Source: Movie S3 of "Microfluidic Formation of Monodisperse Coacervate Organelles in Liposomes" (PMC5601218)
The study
The authors use a glass microcapillary microfluidic device to make water-in-oil-in-water double emulsion droplets that become phospholipid (egg PC) liposomes, and load them with oppositely charged molecules that can phase-separate into liquid droplets called coacervates. There are no living cells.

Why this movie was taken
It tests how the liposome contents respond to temperature. According to the text, the liposomes hold polyU RNA (polyanion) and spermine (polycation), whose reported transition temperature is about 20 °C; the temperature is moved below and above it. The file opens with a title card. The last frame is a single greyscale transmitted-light field with no visible labels; whether other parts show fluorescence is not known. Such preparations can also contain residual oil droplets with excess lipid. The card says "Sample rate: 5 ppm" (probably 5 pictures per minute, about 12 s apart; not confirmed), played at 15 fps. No clock, temperature readout or scale bar is seen in the frames checked.

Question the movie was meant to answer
What, if anything, changes inside the liposomes as the temperature is changed, where, and over how many frames?

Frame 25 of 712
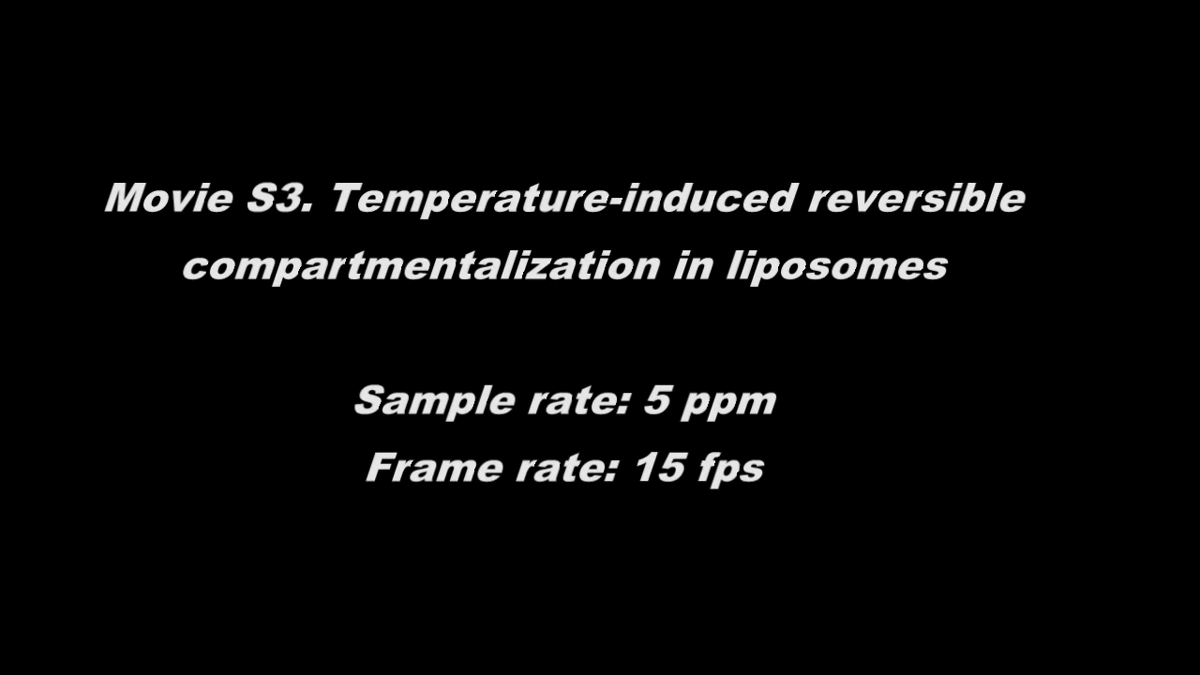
The system is a cell-sized liposome: a thin egg PC membrane enclosing water, polyU RNA and spermine. PolyU carries a negative phosphate on every nucleotide, and spermine is a small polyamine with up to four positive charges. When they pair, they release counterions and bound water, and the mixture can separate into an RNA-rich liquid, the coacervate, and a dilute phase around it. In bulk solution, polyU–spermine mixtures are reported to demix on warming and remix on cooling, as expected when the entropy gained from that release drives association. The membrane should hold the RNA inside, so each liposome is a closed vessel in which temperature alone could make or dissolve a membraneless compartment, loosely like a nucleolus or stress granule in a cell.

The experiment will move the temperature across about 20 °C. If demixing occurs, I would expect many small droplets inside the lumen, which then fuse, sink or wet the membrane, and later vanish if it reverses. Residual oil droplets should not dissolve in this way, which helps tell them apart.

The state of the liposomes is still unknown, because this frame is only the title card. Its "reversible compartmentalization" is the authors' claim, to be tested against the coming frames.

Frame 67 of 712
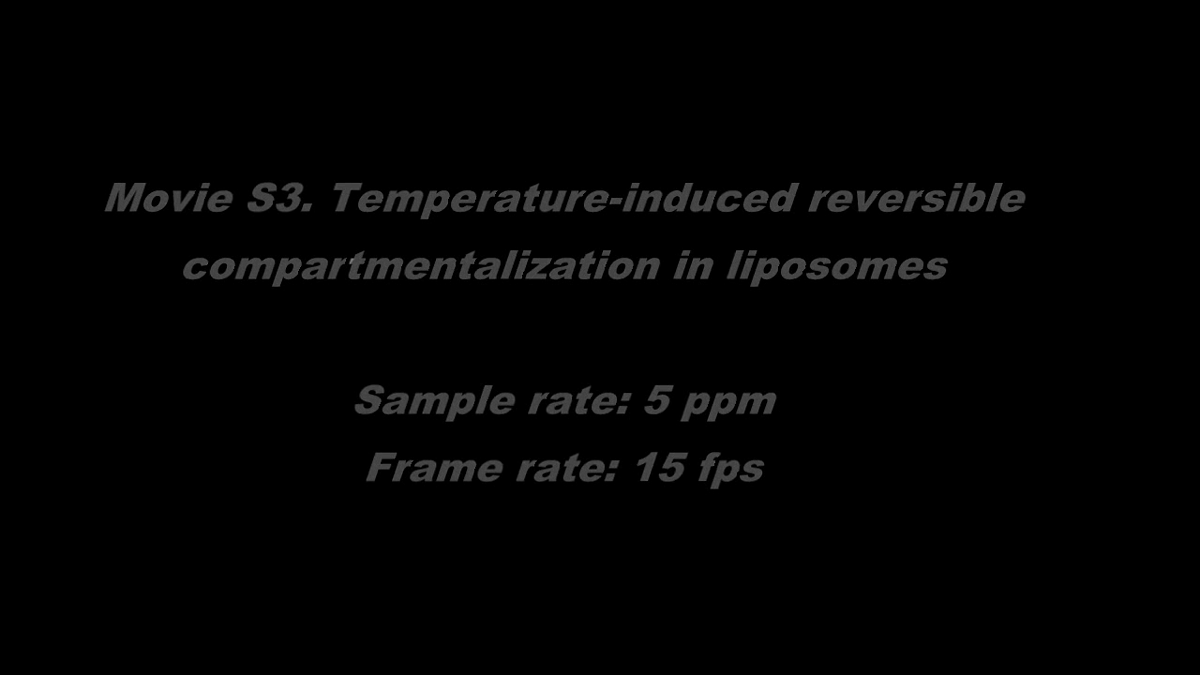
The liposomes have still not come into view, so nothing can yet be said about whether their polyU and spermine are mixed or demixed. Only the title card is shown, fading out, and that fade is an editing effect with no bearing on RNA or membrane. These frames should therefore not be counted as experimental time when the speed of any transition is worked out.

The first view of the lumens will matter most. A uniform interior would fit polyU and spermine dissolved together, probably below about 20 °C, although droplets too small to resolve could look the same. Droplets already present would mean either that the recording starts above the transition or that they are residual oil, and only their response to later temperature changes could separate the two.

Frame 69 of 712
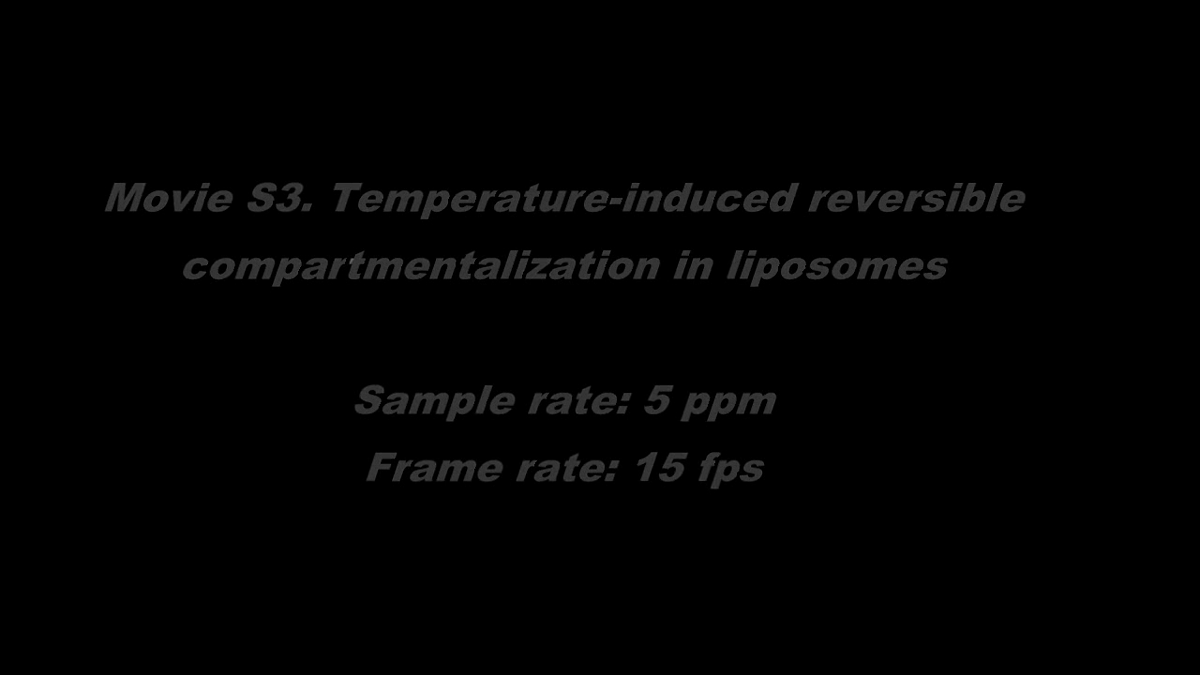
The liposomes are still out of view, so this interval shows nothing about whether their polyU and spermine are mixed or demixed. Only the title card is present, fading further, and no membrane or lumen shows through it even when the frame is brightened. The state of the RNA at the start of the recording, and the direction in which temperature is first moved, therefore remain open, and the expectations set out earlier are neither supported nor weakened.

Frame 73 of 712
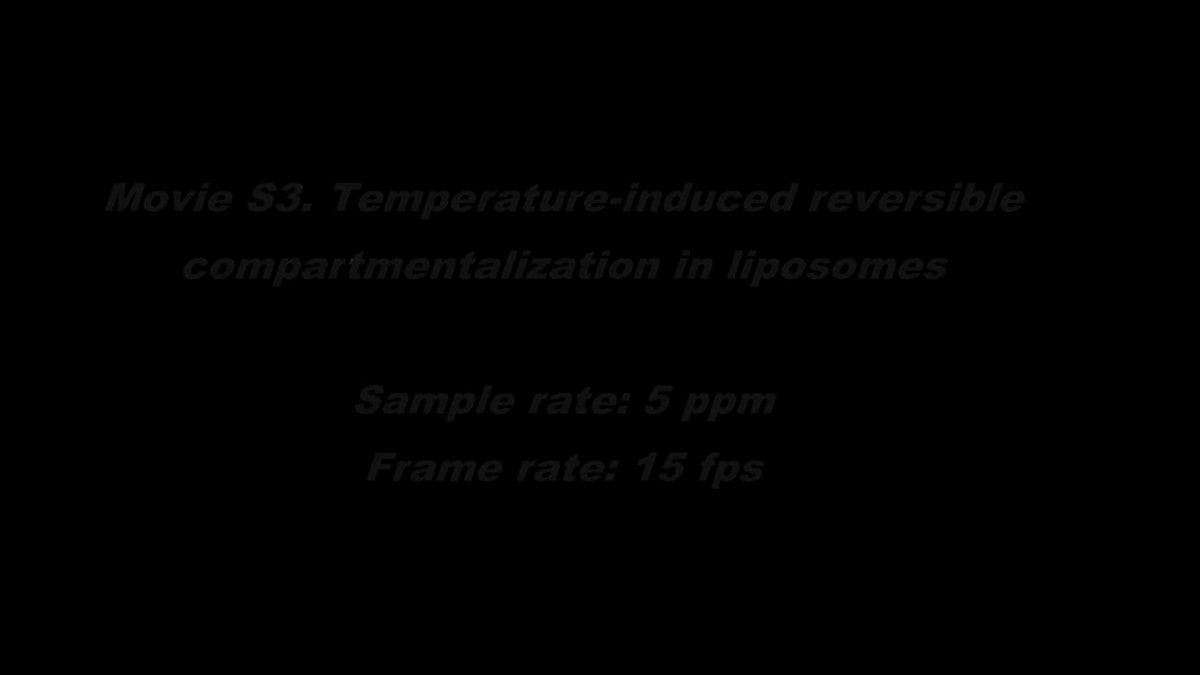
The liposomes remain unseen, so the polyU and spermine inside them could still be either mixed or demixed. The title card has now faded almost to nothing, and no membrane, lumen or droplet shows behind it even after strong brightening, so the recording of the sample has not begun by this frame.

Nothing here bears on the transition near 20 °C, and the earlier expectations stand untested. If the next footage fades in as the card faded out, a gradual gain in contrast across the whole field would be editing. Demixing should instead change the lumens while the surrounding water and any residual oil droplets stay the same.

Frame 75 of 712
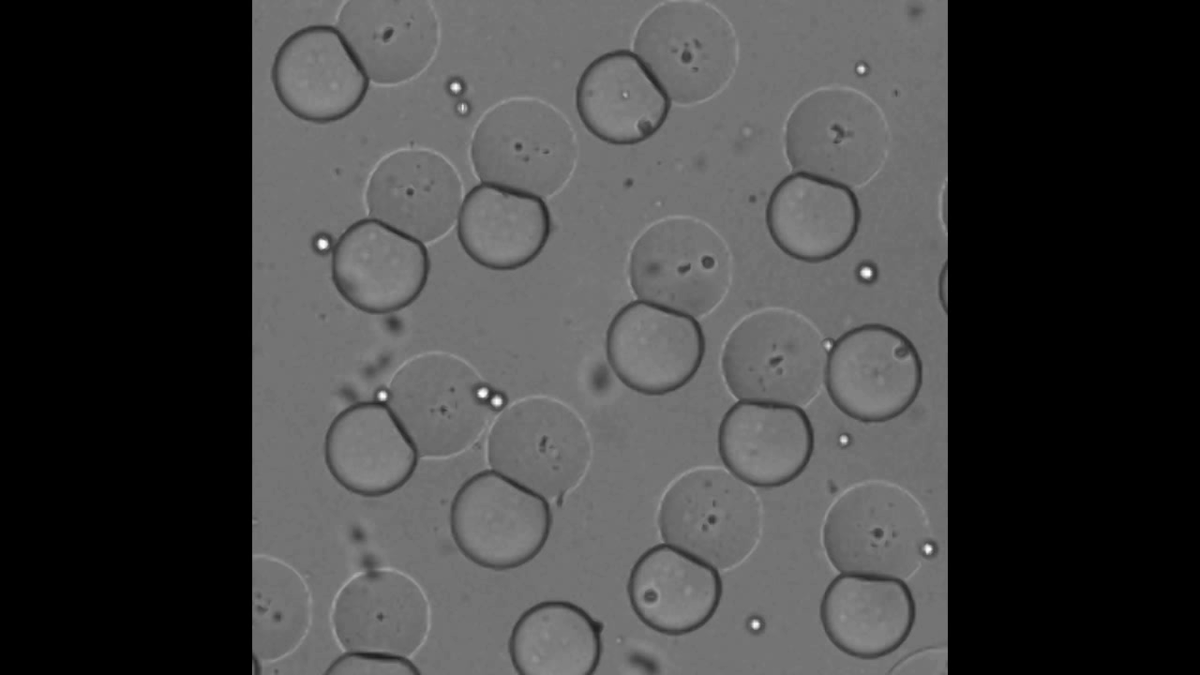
The liposomes are now in view, and most of them are paired with a droplet that is probably residual oil. The thin, faintly outlined spheres fit aqueous lumens bounded by a lipid membrane. Their thick, dark-edged partners bend light strongly, as oil holding excess lipid would. The flattened contact suggests partial dewetting: interfacial tensions probably pulled the oil off the membrane into a cap without detaching it. A few oil droplets hold a small round inclusion, possibly trapped water, and the central liposome has a similar round body well off its centre.

The lumens look mostly smooth, so any polyU and spermine outside visible bodies is probably dissolved, but nearly every liposome has a few dark specks near its centre. Material denser than the lumen would roll to the lowest point of a sphere and appear central from above. The specks could be small coacervates already present, or RNA or lipid aggregates. Their irregular, clustered outlines do not decide between these, because liquid droplets that touch before fusing look much the same. With no earlier sample frame, no transition can be claimed. Whether the specks fuse, round up or dissolve with temperature will be the test.

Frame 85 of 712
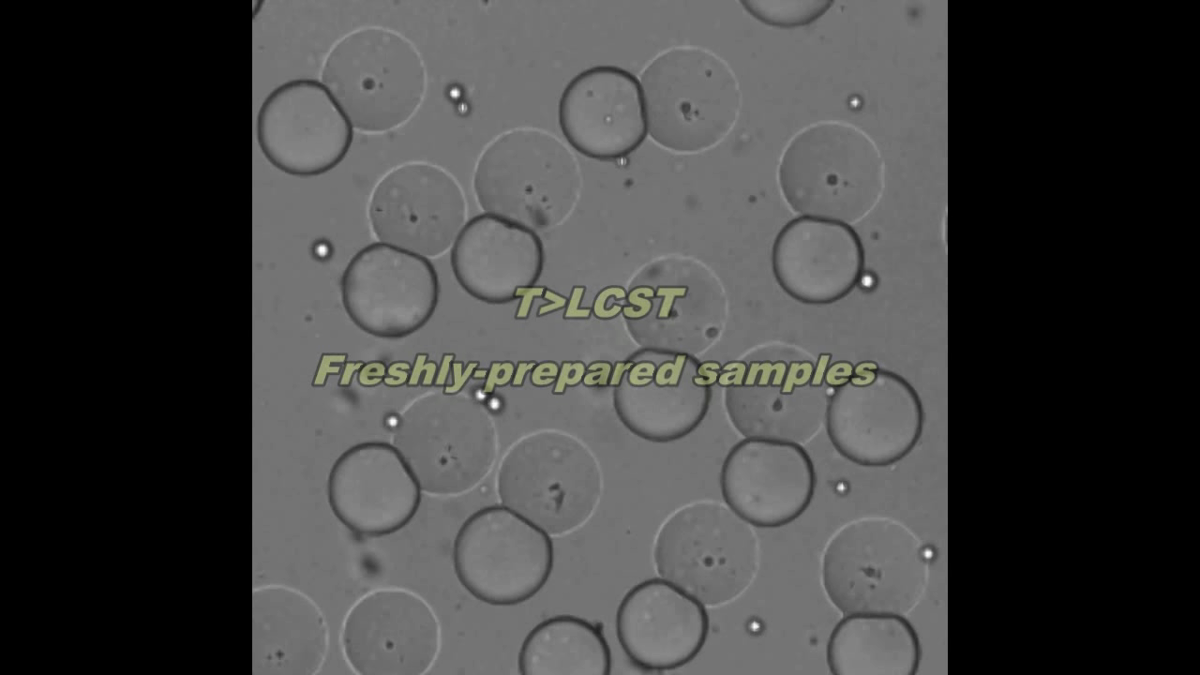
The liposomes are already demixed, and their small coacervates are now coarsening: the authors' caption places these freshly prepared samples above the transition temperature (LCST). In the upper-right liposome, an irregular cluster becomes one rounded body with a small satellite by about frame 80 and stays that way; the upper-left cluster also rounds up. Merging and rounding fit polyU–spermine liquid pulled together by surface tension, which favours coacervates over solid aggregates. Coarsening is incomplete, as other liposomes still hold several specks that shift and regroup, and some apparent mergers could be simple overlap.

The round inclusions in three oil droplets move to the edge and are gone by about frame 83, and the similar body in the central liposome crosses to its rim by frame 85. They travel the same way as the drifting liposome–oil pairs but about twice as fast. That favours loose particles carried past above or below them, although trapped water leaving the oil is possible. The pairs also drift and turn past nearly stationary particles, suggesting gentle flow. No temperature-driven transition is visible yet.

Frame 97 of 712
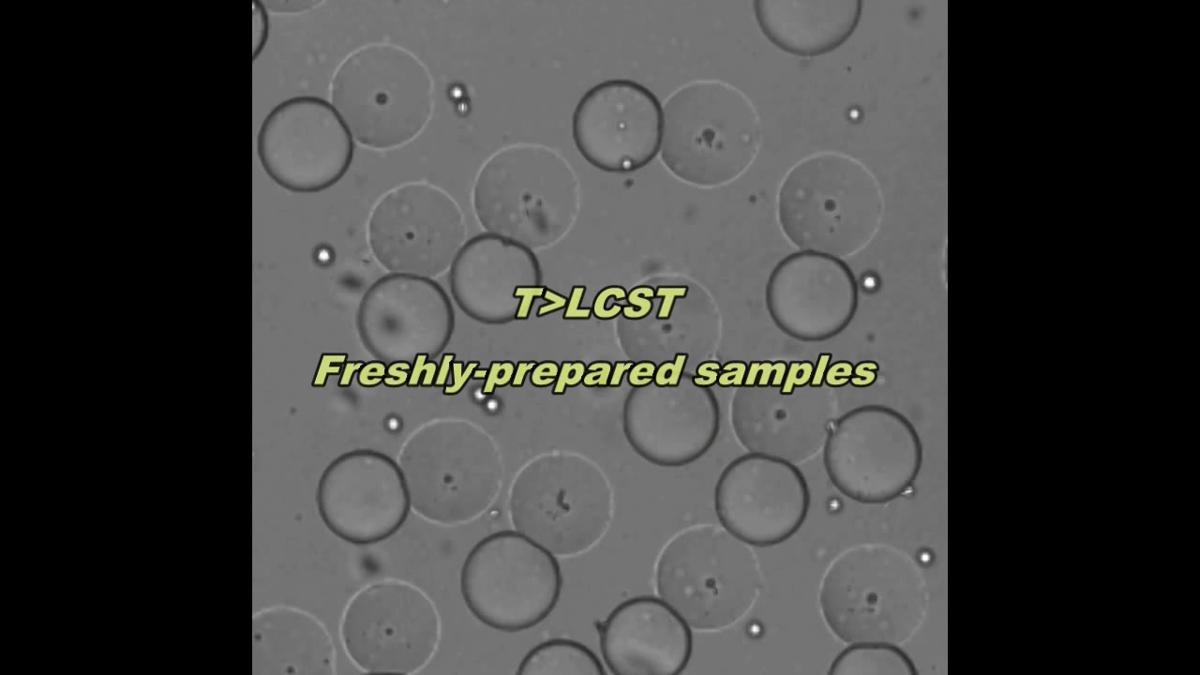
The demixed RNA–spermine phase keeps coarsening inside the liposomes. In the lower-right liposome an irregular cluster pulls together into one rounded body by about frame 89–91, leaving small satellites. The specks in the lower-left liposome largely gather into one main body, and the teardrop-shaped body in the liposome beneath the caption rounds up. Rounding after contact again fits a liquid minimising its surface. Coarsening is uneven: the top-centre liposome still holds a cluster, and the lower-centre one a rounded body with several small specks. That body looks bent and elongated only because the liposome has drifted over a dark mark fixed in the image, probably dirt in the optics, which lay at its rim in the first sample frame.

The liposomes are also probably still shedding their oil. Flattened contacts have shrunk, oil droplets look rounder, and partners' centres sit slightly farther apart in several pairs, all still attached. Tilting could contribute, but the shared trend favours progressive dewetting as the interfacial tensions relax.

No dissolution is seen, as expected while the sample stays above the LCST.

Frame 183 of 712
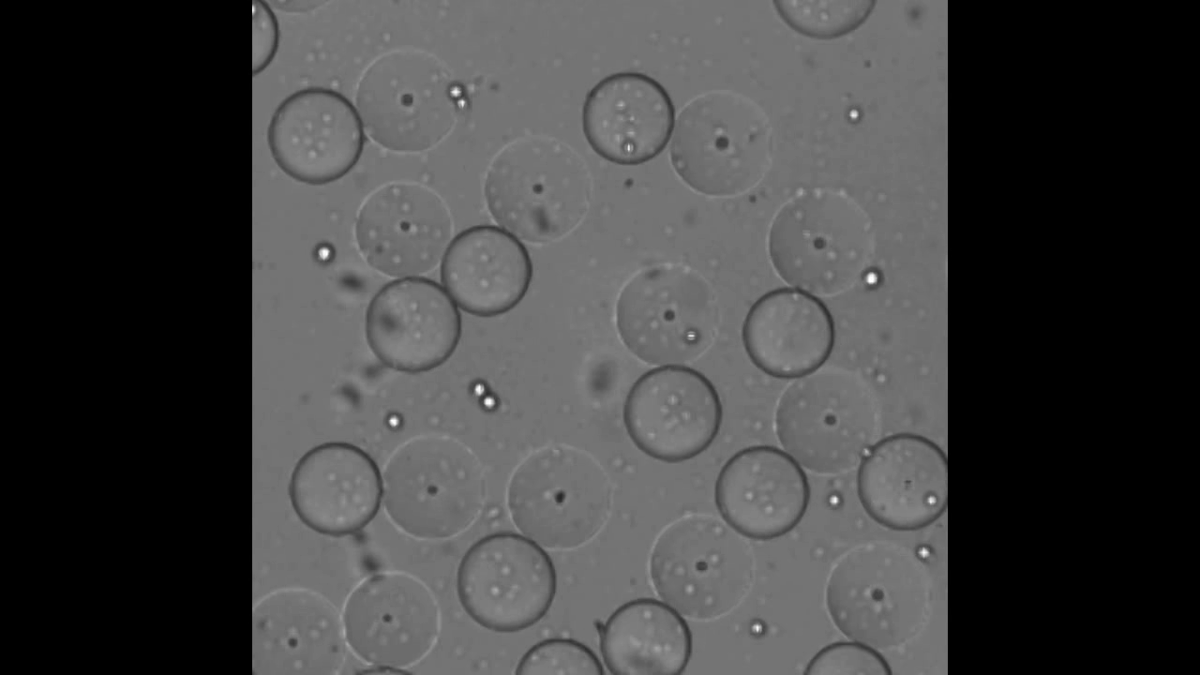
Inside nearly every liposome, the polyU–spermine coacervate has now gathered into one compact body at the centre, probably the low point where dense droplets settle and meet. In the top-centre liposome, the cluster becomes a round main body with a small, increasingly faint satellite. The upper-right body is teardrop-shaped at frame 111 and round by 126, as expected of a fused liquid relaxing under surface tension. In the lower-centre liposome two or three rounded droplets merge into one body by 183; its remaining irregular outline comes from the fixed dark mark lying over it, not from stiff material. Each membrane keeps its RNA separate, so coarsening ends at about one droplet per vessel.

Pale spots multiply over liposomes, oil droplets and the water between. That spread argues against new coacervates in the lumens; probably they are material on the chamber surface, with the oil droplets acting as lenses, although water droplets forming in the oil could contribute.

Contacts with oil are now narrow, so dewetting has continued. The coacervates have not dissolved.

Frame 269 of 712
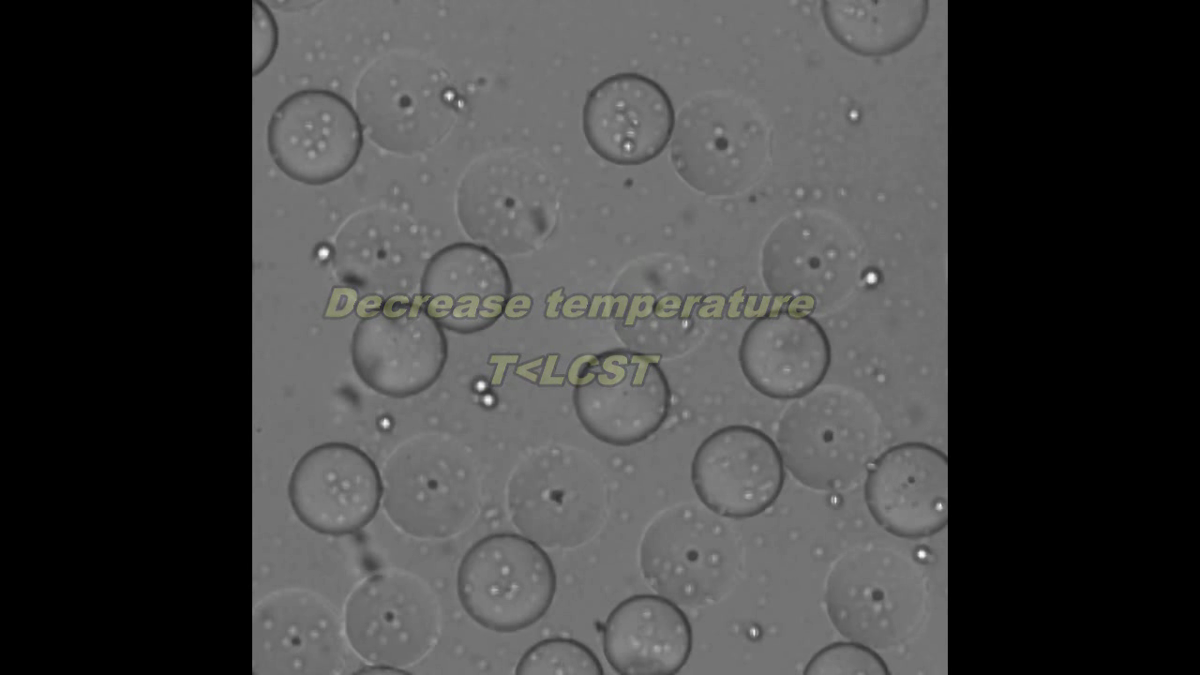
The coacervates persist although the authors' caption, up by frame 212, announces cooling below the LCST. Wherever the caption leaves the lumen clear, the liposome keeps a compact dark body of about the same size, roughly a tenth of the liposome's diameter, so no bulk remixing of polyU and spermine is visible yet. The caption may mark the start of cooling or its target, with the sample still above the transition; slow dissolution is also possible. The lower-centre body looks angular only where the fixed dark mark overlaps it, and is otherwise as compact as its neighbours.

As oil droplets drift, the pale spots do not travel with them: the central droplet slides off its cluster, which is left at and beyond its edge. This supports material on the chamber surface and weakens water forming inside oil. Several liposome–oil pairs shift and pivot, still touching. Liposome outlines fade but diameters hold, so a focus shift is likelier than membrane loss or swelling.

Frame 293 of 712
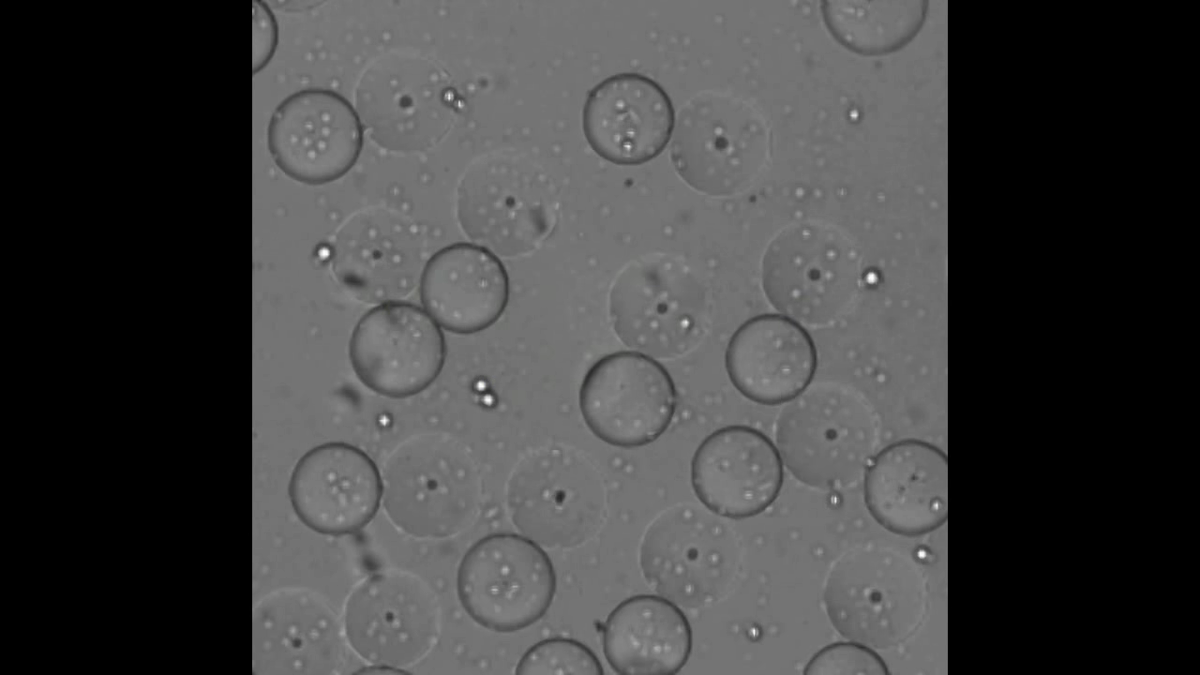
The RNA–spermine phase is still demixed. Every fully visible liposome keeps one main coacervate of about its earlier size, including the central liposome, whose body is clear now that the caption has gone. This interval lasts nearly five minutes if each frame is one picture about 12 s apart, or half that if each picture is held for two frames, as in the authors' companion movie. The bodies do not shrink measurably in that time. The likelier reading is that the lumens have not cooled far enough, though slow dissolution remains possible.

The lower-centre coacervate seems to change outline, but mainly because it shifts slightly beneath the fixed dark mark; no late fusion or relaxation needs to be invoked.

The right-hand liposome shifts toward its departing oil partner, and its coacervate moves too, staying central. That fits a dense body enclosed in the lumen and settling at its low point, rather than debris fixed to the chamber.

